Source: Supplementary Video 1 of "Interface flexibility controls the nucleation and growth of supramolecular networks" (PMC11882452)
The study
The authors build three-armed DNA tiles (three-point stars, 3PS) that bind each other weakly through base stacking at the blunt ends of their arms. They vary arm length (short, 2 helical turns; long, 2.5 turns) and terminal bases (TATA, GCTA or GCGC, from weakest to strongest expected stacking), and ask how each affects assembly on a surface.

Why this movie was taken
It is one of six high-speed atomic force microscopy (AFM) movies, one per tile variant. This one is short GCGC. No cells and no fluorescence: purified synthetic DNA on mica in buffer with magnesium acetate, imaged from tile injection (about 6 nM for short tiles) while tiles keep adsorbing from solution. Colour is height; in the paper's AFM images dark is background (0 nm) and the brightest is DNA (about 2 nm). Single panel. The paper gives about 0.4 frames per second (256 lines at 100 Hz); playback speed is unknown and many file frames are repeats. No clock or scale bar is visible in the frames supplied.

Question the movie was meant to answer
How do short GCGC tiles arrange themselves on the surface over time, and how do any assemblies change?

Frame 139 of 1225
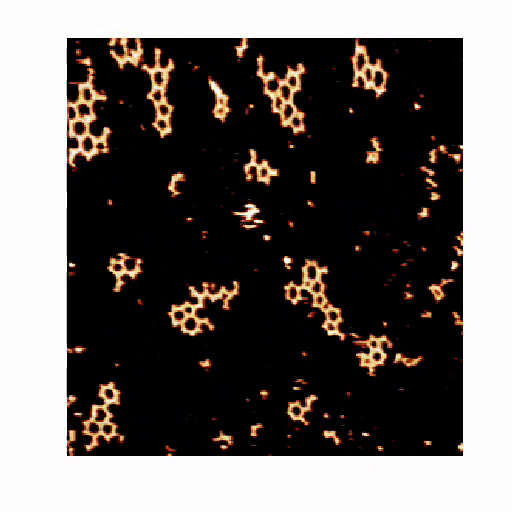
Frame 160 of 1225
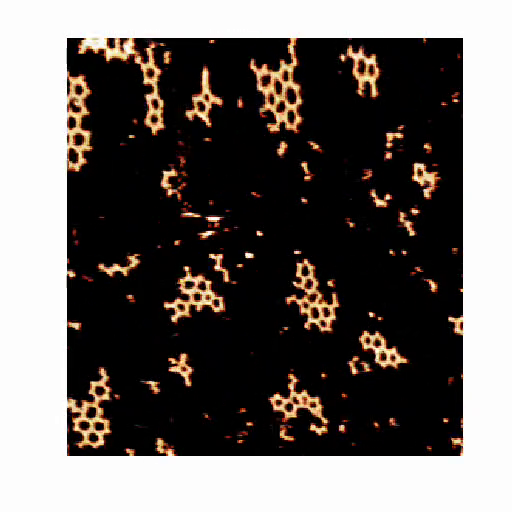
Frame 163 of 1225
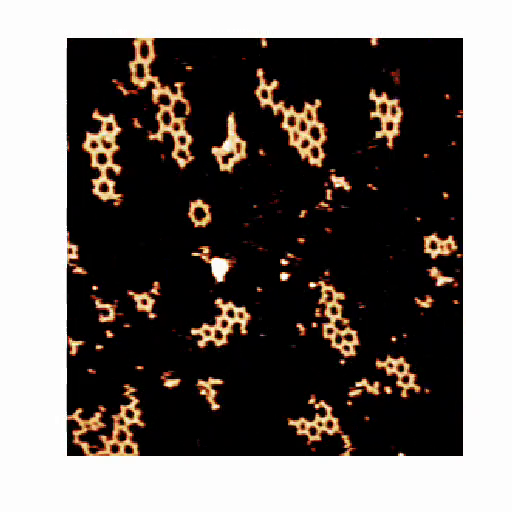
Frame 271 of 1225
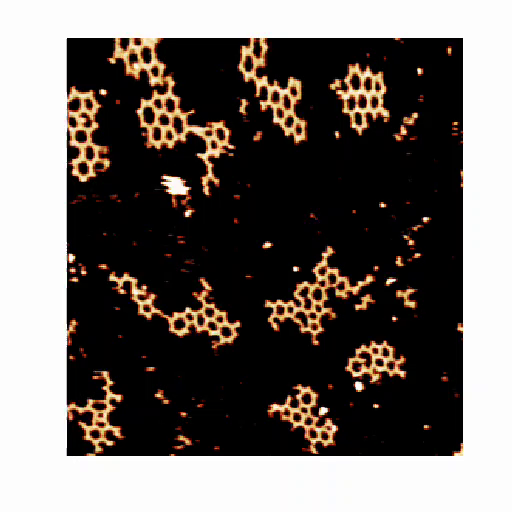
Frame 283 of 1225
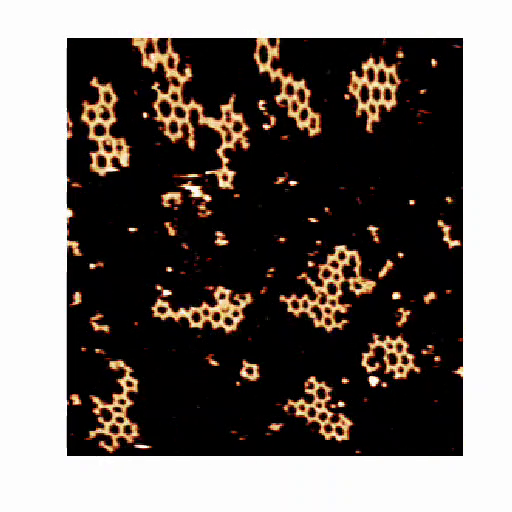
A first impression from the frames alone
Patches seem to keep their places while their tiles turn over. Apart from field-wide drift, the left-centre row and right-centre lattice keep nearly the same separation in sampled views from about 394 to 1216. The mid-field cluster also stays at a similar offset from a tall fixed particle late in the movie. Patches therefore probably do not diffuse and collide. Fusion would occur by filling the mica between fixed patches, and a patch would be a persistent site rather than a fixed set of tiles (inference). The notes left patch sliding unresolved.

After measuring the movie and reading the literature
DNA islands stay put; their edges change
Once a honeycomb patch of DNA tiles spans several rings it stays at one place on the mica for hundreds of movie frames while its edges change, and in the one joining event measured, the two patches did not move towards each other.

Not established: ring-by-ring continuity across the camera jumps, rotation, the cause of arrest, and more than one fusion. Several supplementary HS-AFM figures stayed unopened.

Short GCGC tiles form honeycomb islands on mica while the view drifts, jumps and stretches. The question was whether islands themselves move and collide, or stay where they are.

Within uninterrupted stretches they stay. From frame 832 to 1213, 27 rings in five islands, 15 of them in one, shared over 40 px of drift and then differed from a smooth scanner field by 0.7 px median and 1.7 px at most; a ring is about 13 px. Predicting each large island from the others gives under 1 px at lag 20, rising to 2.7 px at lag 80, where only seven cases exist. One tall particle followed the lattice prediction to 0.4 and 1.0 px in two overlapping intervals. Stabilised averages 300 frames apart superimpose. An island moved artificially by 4.8 px was recovered fully in one axis and about half in the other, so only motion above about 0.4 ring is firmly excluded by tracking.

One fusion was measured. Two cores became linked between frames 595 and 739, and all six ring pairs (five rings) moved slightly apart, by 1.3-3.4 px. They did not approach; that material filled the gap is inferred.

Small objects do move. The fraction staying within 3 px between frames rises from 31% for fragments to 100% for the largest islands. The same trend appears in 3 of 3 other movies, but poor template matches make long GCGC weak. Small numbers of rings in every movie jumped by over half a ring at some lag, as real moves or mislinks.

The idea that a patch is a site whose tiles turn over is not shown. Core rings remain at their site in 85-93% of cases after 40 sampled frames, rim rings in about half. Exchange of unlabelled tiles inside a persistent ring cannot be seen.

The likely cause, untested here, is growing contact with mica. The source paper says so in words: nuclei are less diffusive because of larger contact areas, and polygons keep reshuffling; its simulation includes a surface penalty for bonded tiles. The figures opened do not plot island positions or how islands join. Joining by exchange at the gaps is known for DNA origami on lipid bilayers (PMC4560778), and immobility on magnesium-rich mica is familiar. What remains new is a measurement on small tiles, largely expected from what the authors state.

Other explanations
(a) Immobility produced by subtracting a flexible motion field: 0.07. The pair separations use no field, and the particle is outside the fit; but the particle is only one, and the control recovered x motion poorly.
(b) Selection by a tracker that links only slow rings: real for checks. The template search and same-site survival do not need linked ring identity for their result, though their field comes from tracked rings. As the main explanation 0.07.
(c) Slip by exactly one ring hidden by periodicity: 0.03; outlines overlay.
(d) Slow creep below about 0.4 ring: not excluded; the growing separation of the fused pair could be this or scanner relaxation.
(e) Pinning at special mica defects rather than contact over the island: not excluded, 0.2.
(f) Coalescence by drifting islands: out for the one pair measured; not tested elsewhere, and still possible for clusters of 1-3 rings, which do move.
(g) Full tile exchange in place: cannot be tested.

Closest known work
Nearest: PMC4560778 (opened), HS-AFM of blunt-ended cross-shaped DNA origami on a lipid bilayer. Lattices join by repeated association and dissociation of monomers and small oligomers at the gaps, with matched boundaries, rim changes and defect filling. Same: joining through the gap, rim exchange. Differs: origami, bilayer, no drift-corrected core positions in the passages read. It also says origami are strongly immobilised on mica with Mg2+.
PMC11882452 (source, opened): states reduced mobility of nuclei and reshuffling.
PMC9853508 (opened, passages): review; strong mica binding leaves origami immobile.
PMC12058615 (opened, passages): fast origami lattices on mica by HS-AFM; grain-boundary defects may persist; no island tracking in the passages read.
PMC9268156: seen in search only.
Left as new: a measurement, for short tiles on bare mica, of core position, of mobility against island size, and of one joining event without approach.

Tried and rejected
Whole-field correlation alone: drift is non-uniform. Linking across the jumps at 478 and 832: 40-56% of rings matched, ambiguous. Particle comparison 676-823: void, the particle track spanned the jump. Sixfold orientation of islands: too few rings and scanner shear; order parameter 0.25-0.9, no conclusion on rotation. Site memory after complete loss of a patch, and dependence of mobility on stacking strength, were not tested; fragments stayed put more often in short TATA (48%) than in short GCGC (31%), but the movies differ in other ways. Physical units not quoted because the Fig. 3a scale bar and the expected ring size do not obviously agree.

